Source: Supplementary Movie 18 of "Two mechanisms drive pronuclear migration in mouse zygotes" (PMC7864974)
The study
The authors inject mRNAs for fluorescent markers into mouse eggs, fertilise them in vitro and film the live zygotes, asking how the male and female pronuclei move from the periphery towards the cell centre and what the cytoskeleton contributes.

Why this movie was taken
It is part of the description of microtubules near the cell surface during the pronuclear stage. The zygote expresses EMTB-mClover (white), the microtubule-binding domain of MAP7/Ensconsin, which labels microtubules; no drug treatment is mentioned. Asters are microtubule arrays nucleated at acentriolar microtubule-organizing centres (aMTOCs). Left: overview of much of the zygote. Right: what appears to be a magnified view of the aster at upper left, with the cell edge nearby. DNA is not shown. The printed clock runs from 0 to 33 min over 12 frames, about 3 min apart; what 0 min refers to is not stated. Scale bars 10 µm in both panels. Probably Airyscan confocal imaging of a thin slab.

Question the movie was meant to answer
How do the microtubules of an aster behave in the region between the aster and the cell surface, and does the aster's position change over time?

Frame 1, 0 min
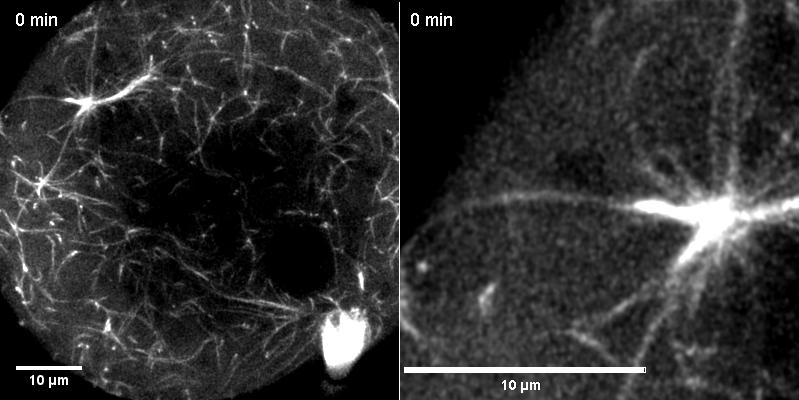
A fertilised mouse egg has no centrioles, so its interphase microtubules grow from scattered aMTOCs and other cytoplasmic sites instead of one dominant centrosome. Microtubules usually keep their minus ends near the organising centre while their plus ends grow, shrink and probe the cytoplasm. One that reaches the cortex could push the aster inward by polymerising against it, or let cortical dynein pull it outward, while dynein along its length could pull through the cytoplasm. The movie can show contacts and displacement, but not force directly.

EMTB-mClover shows a sparse, tangled network, richer in the periphery than in the central cytoplasm. The brilliant mass at the cell margin, with fibres fanning inward, is probably the meiotic spindle remnant beside the second polar body. The round, microtubule-free area about 10 µm wide nearby could be the female pronucleus, though DNA is not shown.

The magnified aster sits roughly 10 µm from the surface and is asymmetric: thick bundles leave its core along with many fainter fibres, and a second, smaller aster lies nearby. One long fibre, perhaps a single microtubule or thin bundle, extends to the cell edge and curves as it approaches. That bend is compatible with compression, but a single frame cannot establish contact, growth or load.

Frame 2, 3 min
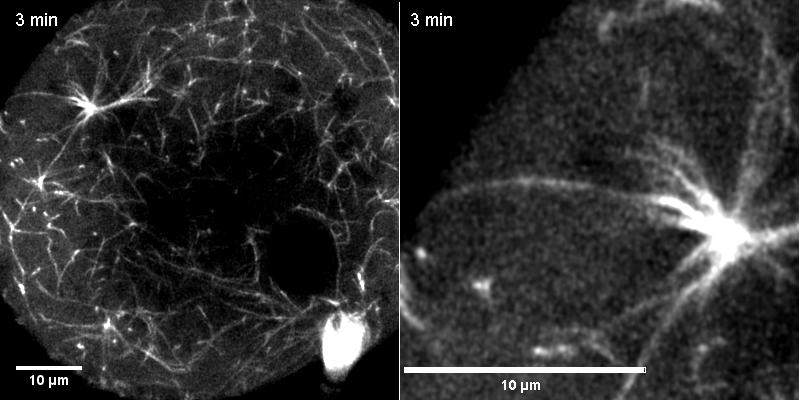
The aster moves inward, with its core shifting about 1 µm away from the nearby surface in 3 min. The smaller aster next to it and the spindle remnant each shift only about 0.4 µm, toward and along the margin respectively, so drift of the whole zygote is unlikely to explain this. The long fibre still spans from the aster to the cell edge and remains bowed. As the gap has widened, it has probably lengthened by plus-end growth or slid outward from the core. A cortical pull would be expected to draw the aster outward and straighten the fibre, so this fits pushing better, although dynein pulling from the inner side remains possible.

The aster is also remodelling: its cortex-facing side now splays into several curved bundles, while the thick arm toward the smaller aster has thinned. Unbundling, new growth or fibres tilting into the slab could each contribute. The probable pronucleus looks slightly larger and more clearly bordered by microtubules, from swelling or a focal shift.

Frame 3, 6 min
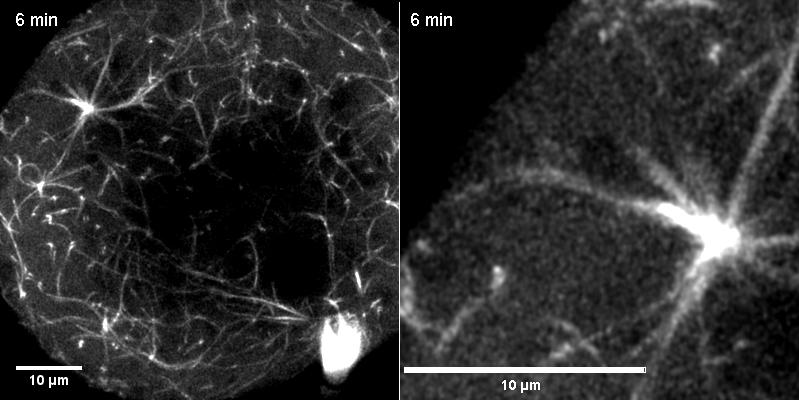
The aster's inward movement stalls: its core slips back perhaps 0.4 µm toward the surface, giving up part of the earlier 1 µm gain. The long fibre still runs toward the cell edge, but it is now more arched and looks broader, the bow of its outer part roughly doubling from 0.4 to 1 µm. Continued growth against a resisting cortex would bend it this way, but so would the core settling back onto a fibre of unchanged length. The greater bowing argues against this fibre being pulled taut by cortical dynein. The backward slip equally shows that pushing, if present, does not win steadily, and other arms probably contribute opposing forces.

The splayed cortex-facing bundles have been reduced to one thick, short bundle and a fainter neighbour, while diffuse fibres on another side have given way to a long, straight arm. Zippering together, turnover or tilting through the thin slab could explain this. The probable pronucleus is no larger than at 3 min, so its slight apparent swelling may have been a focal effect. Long microtubules still follow its cortex-facing side and end near the spindle remnant, while its opposite edge is only loosely bordered.

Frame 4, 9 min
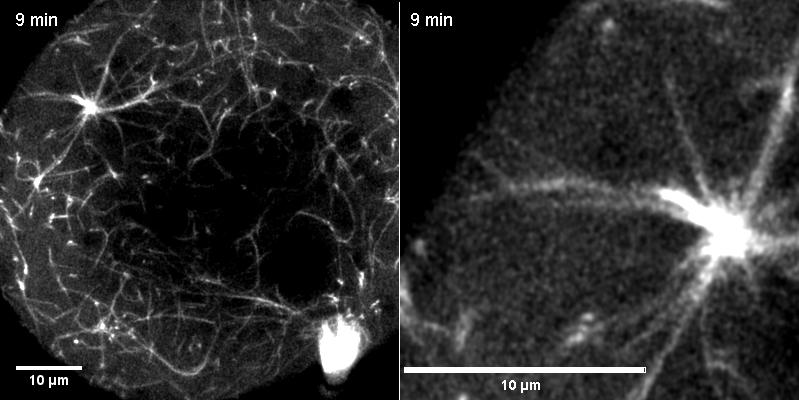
The aster creeps inward again, its core moving roughly 0.4 µm away from the surface and about recovering the previous backward slip. The long cortex-directed fibre flattens as this happens. A compressed microtubule that relaxes while driving its aster inward would do this, but so would a fibre held at the cortex while dynein on other arms pulls the core away. Cortical pulling alone would straighten the fibre but should draw the core outward, so it fits poorly.

The fibre now looks like a bundle of at least two strands, separated near the core and splayed toward the cell edge, so the earlier single-microtubule possibility looks unlikely. Several microtubules could share any load, and their changing paths make the bend an uncertain gauge of force.

The core also looks larger and carries more fibres, including a fan toward the smaller aster and one fine, straight fibre replacing the blurred neighbour. New growth or a slight focal change could explain this.

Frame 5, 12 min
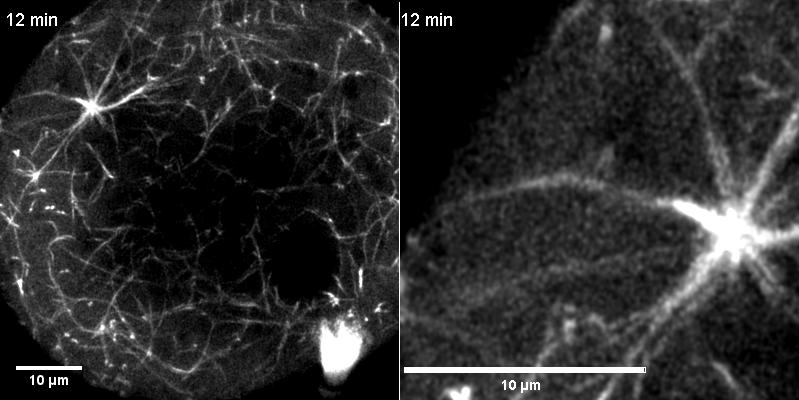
The aster pauses after its last inward step: its core keeps its distance from the surface and moves only about 0.2 µm along it. Its long cortex-directed fibre nevertheless arches more, the bow of its outer part rising from about 0.5 to 1 µm. With the core stationary, the fibre has not been squeezed by the core slipping back, so it has probably grown, slid outward from the core, or swung into a more curved path within the slab. Growth under compression would fit, but it moves the aster no farther in this interval, so bending by itself is a poor gauge of thrust.

The cortex-facing array is also turning over. The lower of the two strands is no longer visible beside the stout bundle, while a faint, gently curved fibre now runs below it toward the surface; the strand may have splayed away, or a new microtubule may have grown. A faint short rod also touches the arched fibre. The once-fine fibre on another side has become longer and thicker, splitting into strands near the core. Short arms appear on the inner side, joining the long arm already running along the border of the central cytoplasm, and dynein could also pull on these.

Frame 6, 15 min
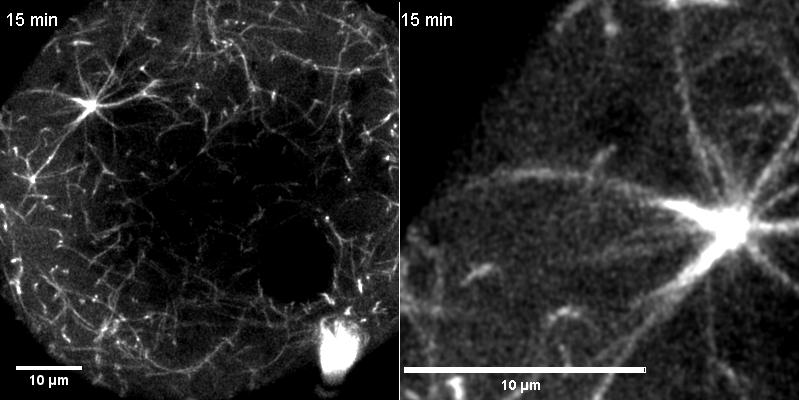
The aster's inward movement remains paused: its core holds its distance from the surface to within about 0.2 µm. Its long cortex-directed fibre stays bowed by about 0.9 µm, no more than before, but the crest of the bend has moved toward the cell edge, so the outer part now curves more sharply as it approaches the margin. Plus-end growth against or along the cortex could shift the bend this way, as could the outer segment tilting into the slab. A sustained bow without advance suggests any push is too weak, too glancing, or balanced by other arms. The short rod that touches the fibre is clearer now, as a branch or a crossing microtubule.

Microtubules toward the smaller aster gather into a denser bundle at the core, probably by zippering or new growth, while the inner arms lengthen. The smaller aster shifts roughly 0.6 µm outward, widening the gap between the two. Sliding between overlapping arms could separate them, but so could cortical pulling on the smaller aster.

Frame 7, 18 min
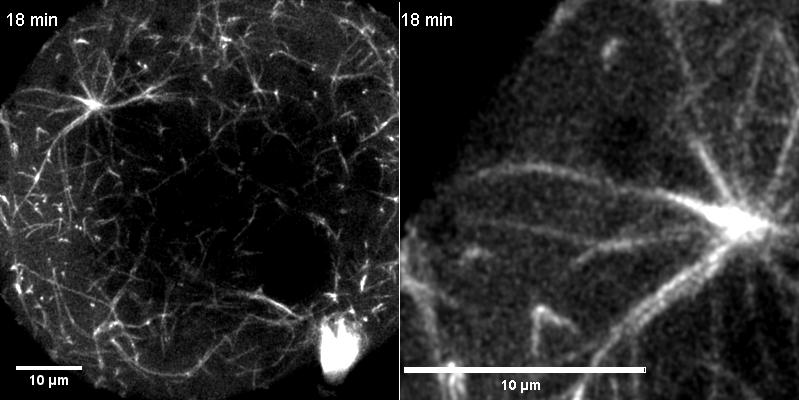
The aster barely moves inward, its core shifting at most about 0.3 µm away from the surface, while the spindle remnant stays put. The core has become smaller and drawn out along the line of its long cortex-directed fibre, so the exact distance is uncertain. That fibre stays arched, its outer end fading just short of the cell edge, so it still does not look taut, as cortical pulling would make it. The short inner arms have dimmed or left the slab, but the long arm along the border of the central cytoplasm persists, so pulling along it remains possible.

The smaller aster has lost most of its rays, and its focus is now a dimmer node with a few short branches. The dense bundle runs through this node and beyond it toward the surface, resolved into two parallel strands, perhaps through plus-end growth past the node or because the focus is dispersing or leaving the slab. Fainter cortex-facing fibres have sharpened and lengthened beside it, so more microtubules now reach into the peripheral gap, and the short crossing rod is gone, favouring a transient crossing over a stable branch.

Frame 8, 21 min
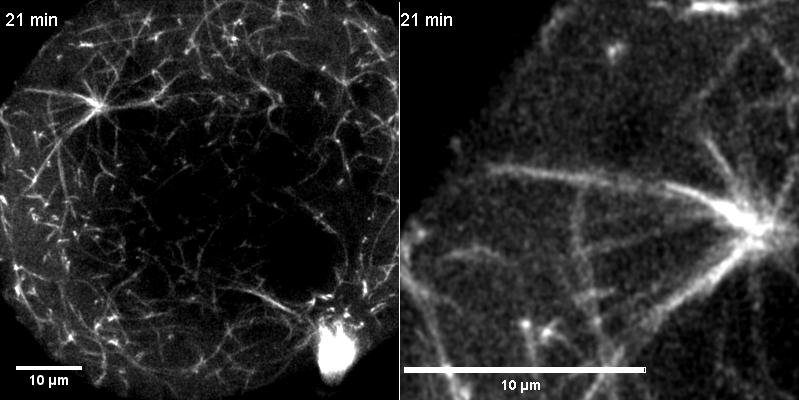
The aster keeps moving inward: its core shifts roughly 0.4–0.6 µm farther from the surface, with uncertainty because its bright centre has narrowed. The long cortex-directed fibre straightens slightly at the same time, and its hooked outer end is gone. Relaxation of a compressed fibre as it drives the core away would look like this. However, the fibre now ends 1–2 µm short of the visible cell edge, so its tip may have shortened, been drawn inward with the core or left the slab. If it has truly lost contact, it cannot be pushing on the cortex now, and other microtubules, inward dynein pulling or movement of the surrounding cytoplasm would have to sustain the advance. The long inner arm is dimmer as the core moves, which gives no support to pulling along that arm.

The fibre is bright for about 4 µm from the core, then abruptly dimmer, consistent with a bundle whose microtubules end at different distances. The two strands toward the smaller aster, whose dim node is still visible, have merged near the core, probably by zippering. The fan between these bundles has faded, while a fibre crossing the gap has appeared, showing continued peripheral turnover.

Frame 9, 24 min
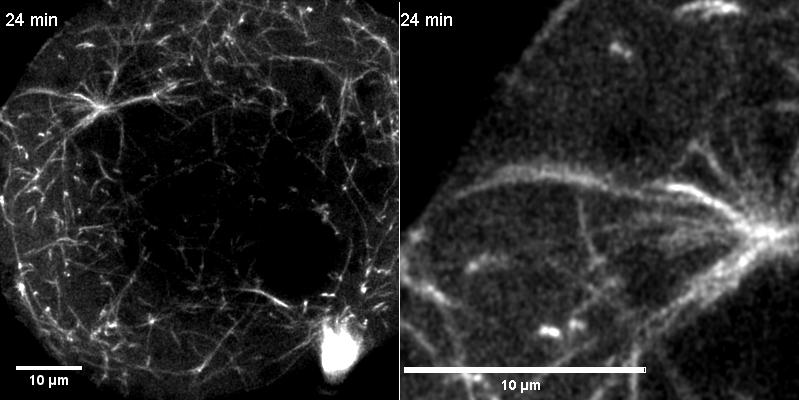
The aster moves inward again, its core shifting about 0.7 µm farther from the surface, its largest step since the first 3 min, while its long cortex-directed fibre reaches back toward the cell edge. The fibre's outer part now arches more and curves along the margin, fading as it nears the surface. Its visible tip lies at least 2 µm beyond its position at 21 min, easily within typical microtubule growth rates, so regrowth fits, though its tip may simply have been outside the slab earlier. A bowed fibre with an advancing core suits growth against the cortex better than cortical pulling, but a glancing tip would deliver little push.

Near the core, the bright segment separates from a dimmer strand that continues outward, supporting a bundle of microtubules with different lengths. The bundle toward the smaller aster splays into several strands, reversing its zippering, and the fan between the two returns. The inner arm along the central cytoplasm has also brightened again, offering dynein a possible track for pulling the aster inward.

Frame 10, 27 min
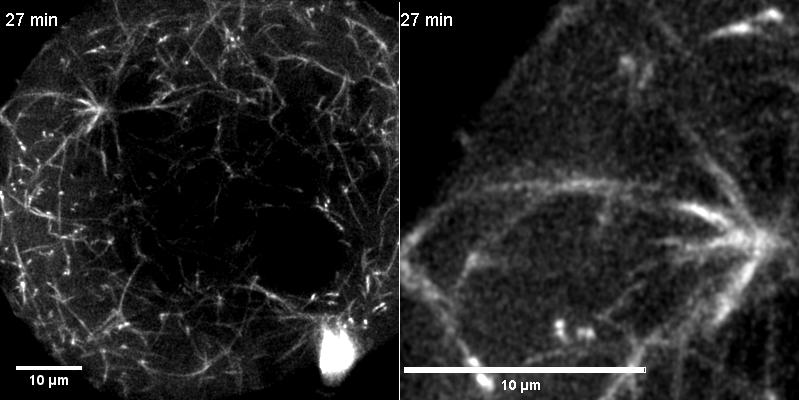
The aster pauses its inward movement: its core keeps its distance from the surface within error, shifting only about 0.3–0.4 µm along the edge. Meanwhile, the long cortex-directed fibre extends its visible end by 2–3 µm to the cell margin, a distance plus-end growth could cover in 3 min. It now forms a broader arch that bends down at the edge, where a second fibre meets it. A tip gliding along the cortex would deliver little inward push, but the fibre is still not taut, as expected under cortical pulling.

The fibre's connection to the core has faded and its bright inner segment is shorter, so the outer part may have detached, slid away or left the slab. If detached, it could not push this core. The diffuse fan has condensed into a definite bundle, probably by zippering, and the arm on its other side has thickened. The inner arm has dimmed as the advance stalls, but the core has dimmed with it, so the aster may have tilted partly out of the slab. The arm was also faint during the advance at 21 min, so its strength does not track inward movement.

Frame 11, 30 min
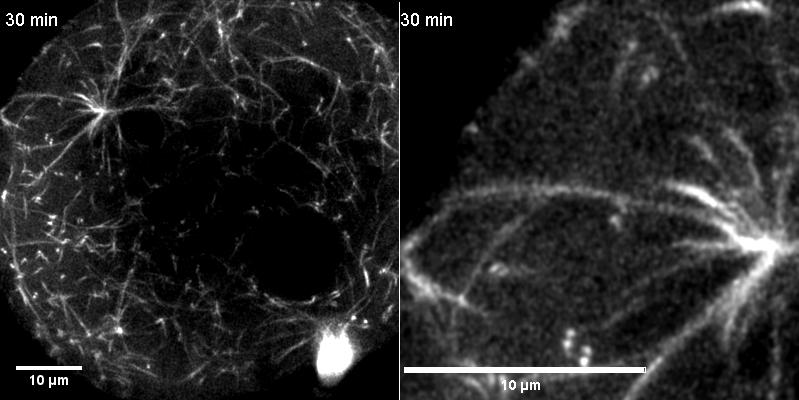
The aster resumes a small inward step, its core shifting roughly 0.3–0.5 µm farther from the surface, while the spindle remnant moves about 0.4 µm along the opposite margin, so the two do not share one drift. The long cortex-directed fibre is again continuous with the core through a thin strand, so the possible detachment at 27 min was more likely a brief loss of signal or a tilt out of the slab. The bright segment diverges from this strand and ends freely well short of the cortex, so it cannot itself be pushing there. The long fibre still arches and bends along the cell margin. It can therefore carry some push, but its glancing tip makes it a poor strut.

The core brightens as more arms converge, and the bundle toward the former smaller aster, which no longer has a compact node, now runs unbroken for at least 8 µm while fraying into side strands. New nucleation, growth or a better focal plane could explain this. The inner arm stays thin despite the advance, weakening any link with inward movement.

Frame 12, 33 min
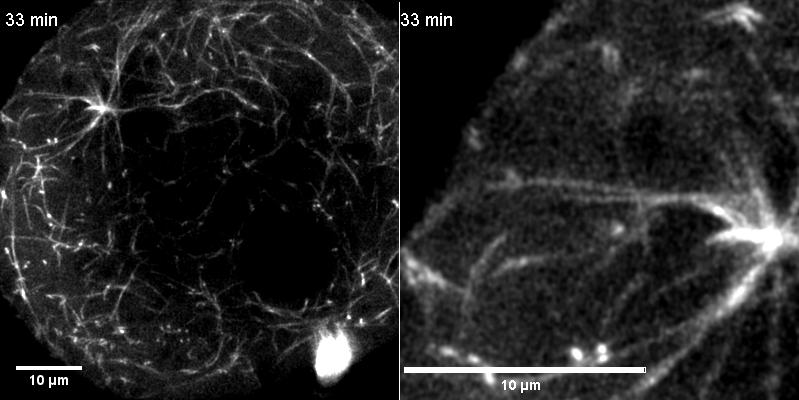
The aster's inward movement pauses as its long cortex-directed fibre pulls back. The core shifts about 0.5 µm, mostly parallel to the nearby surface, while the fibre loses its bend along the margin and ends roughly 2 µm short of the cell edge. Plus-end shortening fits, but the outer part may have left the slab. Losing a cortical prop could explain the pause, yet at 21 min the core advanced after a similar loss, so this fibre alone does not set the pace.

The fibre has straightened distally into two parallel strands, and the free-ended bright segment now appears merged with it near the core, probably by zippering. Toward the second aster, a star-shaped focus with short rays is visible again, about 2 µm from where the smaller aster lay at 15 min. The same aMTOC may have re-entered the slab or regained nucleation, or a different one may have appeared.

Over 33 min, the aster's gap from the surface has widened by about 3 µm in uneven steps; most of this is the core moving inward, with under 1 µm from an outward shift of the nearby margin. This argues against dominant outward cortical pulling, but cannot separate pushing by many short-lived contacts from inward dynein pulling or transport with the cytoplasm.

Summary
Mouse zygotes lack centrioles, so aMTOCs and other cytoplasmic sites organise their microtubules. Over 33 min, the followed aster's gap from the surface widens by about 3 µm in uneven steps: nearly 1 µm by 3 min, a slip back at 6 min, recovery at 9 min, almost no movement from 9 to 18 min, about 1.3 µm between 18 and 24 min, then a pause, a small step at 30 min and another pause. The core itself moves about 2.3 µm inward; the rest is mainly an outward shift of the nearby margin. EMTB-mClover shows its arms continually remodelling by apparent growth, shortening, zippering and fraying, although fibres tilting through the thin slab can look similar, and the peripheral signal falls by about 30%, so gradual dimming alone is not disassembly.

A long arm points toward the cortex throughout. It is usually bowed, ends visibly short of the cell edge at 21 min, reaches outward again at 24–27 min and is short again at 33 min. The spindle remnant slides about 2.5 µm along the margin through the whole movie, but the aster does not move as rigid rotation would predict, and rotation would not widen its gap from the surface.

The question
Partly answered. The aster's position changes: its gap is clearly wider at 24 and 33 min than at 0 min. Its microtubules repeatedly extend into this gap. The long arm approaches the edge at 0 min, arches most at 6 and 12 min, bends along the margin at 27 min and ends short at 33 min.

Bowed fibres and inward displacement fit microtubules pushing against the cortex and oppose dominant outward cortical pulling. However, bending and advance are poorly coupled: the arm arches more at 6 and 12 min while the core slips back or holds still, and the core advances at 21 min without visible contact. The frames cannot show force, confirm cortical contact or exclude inward dynein pulling. Actin-driven transport is another untested possibility: in other work, pronuclear centring in mouse zygotes relies on an F-actin/Myosin-Vb meshwork that also stirs the cytoplasm (PMC4725770), and actin is not labelled here.

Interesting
1. The probable female pronucleus widens from about 11 to 15–16 µm. Its edge toward the cell centre advances, but how far its middle moves (0.4–2.5 µm) depends on how its border is drawn. Growth has moderate confidence, migration low, because focus could contribute and the surrounding central cytoplasm is equally dark. Label DNA and the nuclear envelope and measure its volume in 3D.

2. The smaller aster has a bright focus until 15 min, a dim node with a bundle running through it at 18–24 min, no compact focus at 27–30 min, and a star-shaped focus about 2 µm away at 33 min. Its aMTOC may leave and re-enter the slab, or lose and regain nucleation; the reappearance favours the former over permanent dispersal, with low confidence. Track pericentrin or another aMTOC marker in 3D alongside microtubules.

3. A bright segment diverges from the cortex-directed arm at 24 min, and the arm has two distal strands at 33 min. Dynamic crosslinking might adjust its stiffness; fairly confident about the splitting, unsure of the cause, since the MAP7 microtubule-binding domain itself stabilises microtubules and bundles them at high ratios to tubulin in vitro (PMC10908866). Compare EMTB doses with tubulin staining in unlabelled zygotes, image EB3 to follow tips, and deplete a crosslinker such as MTCL1 (PMC5546597) if the zygote expresses it.

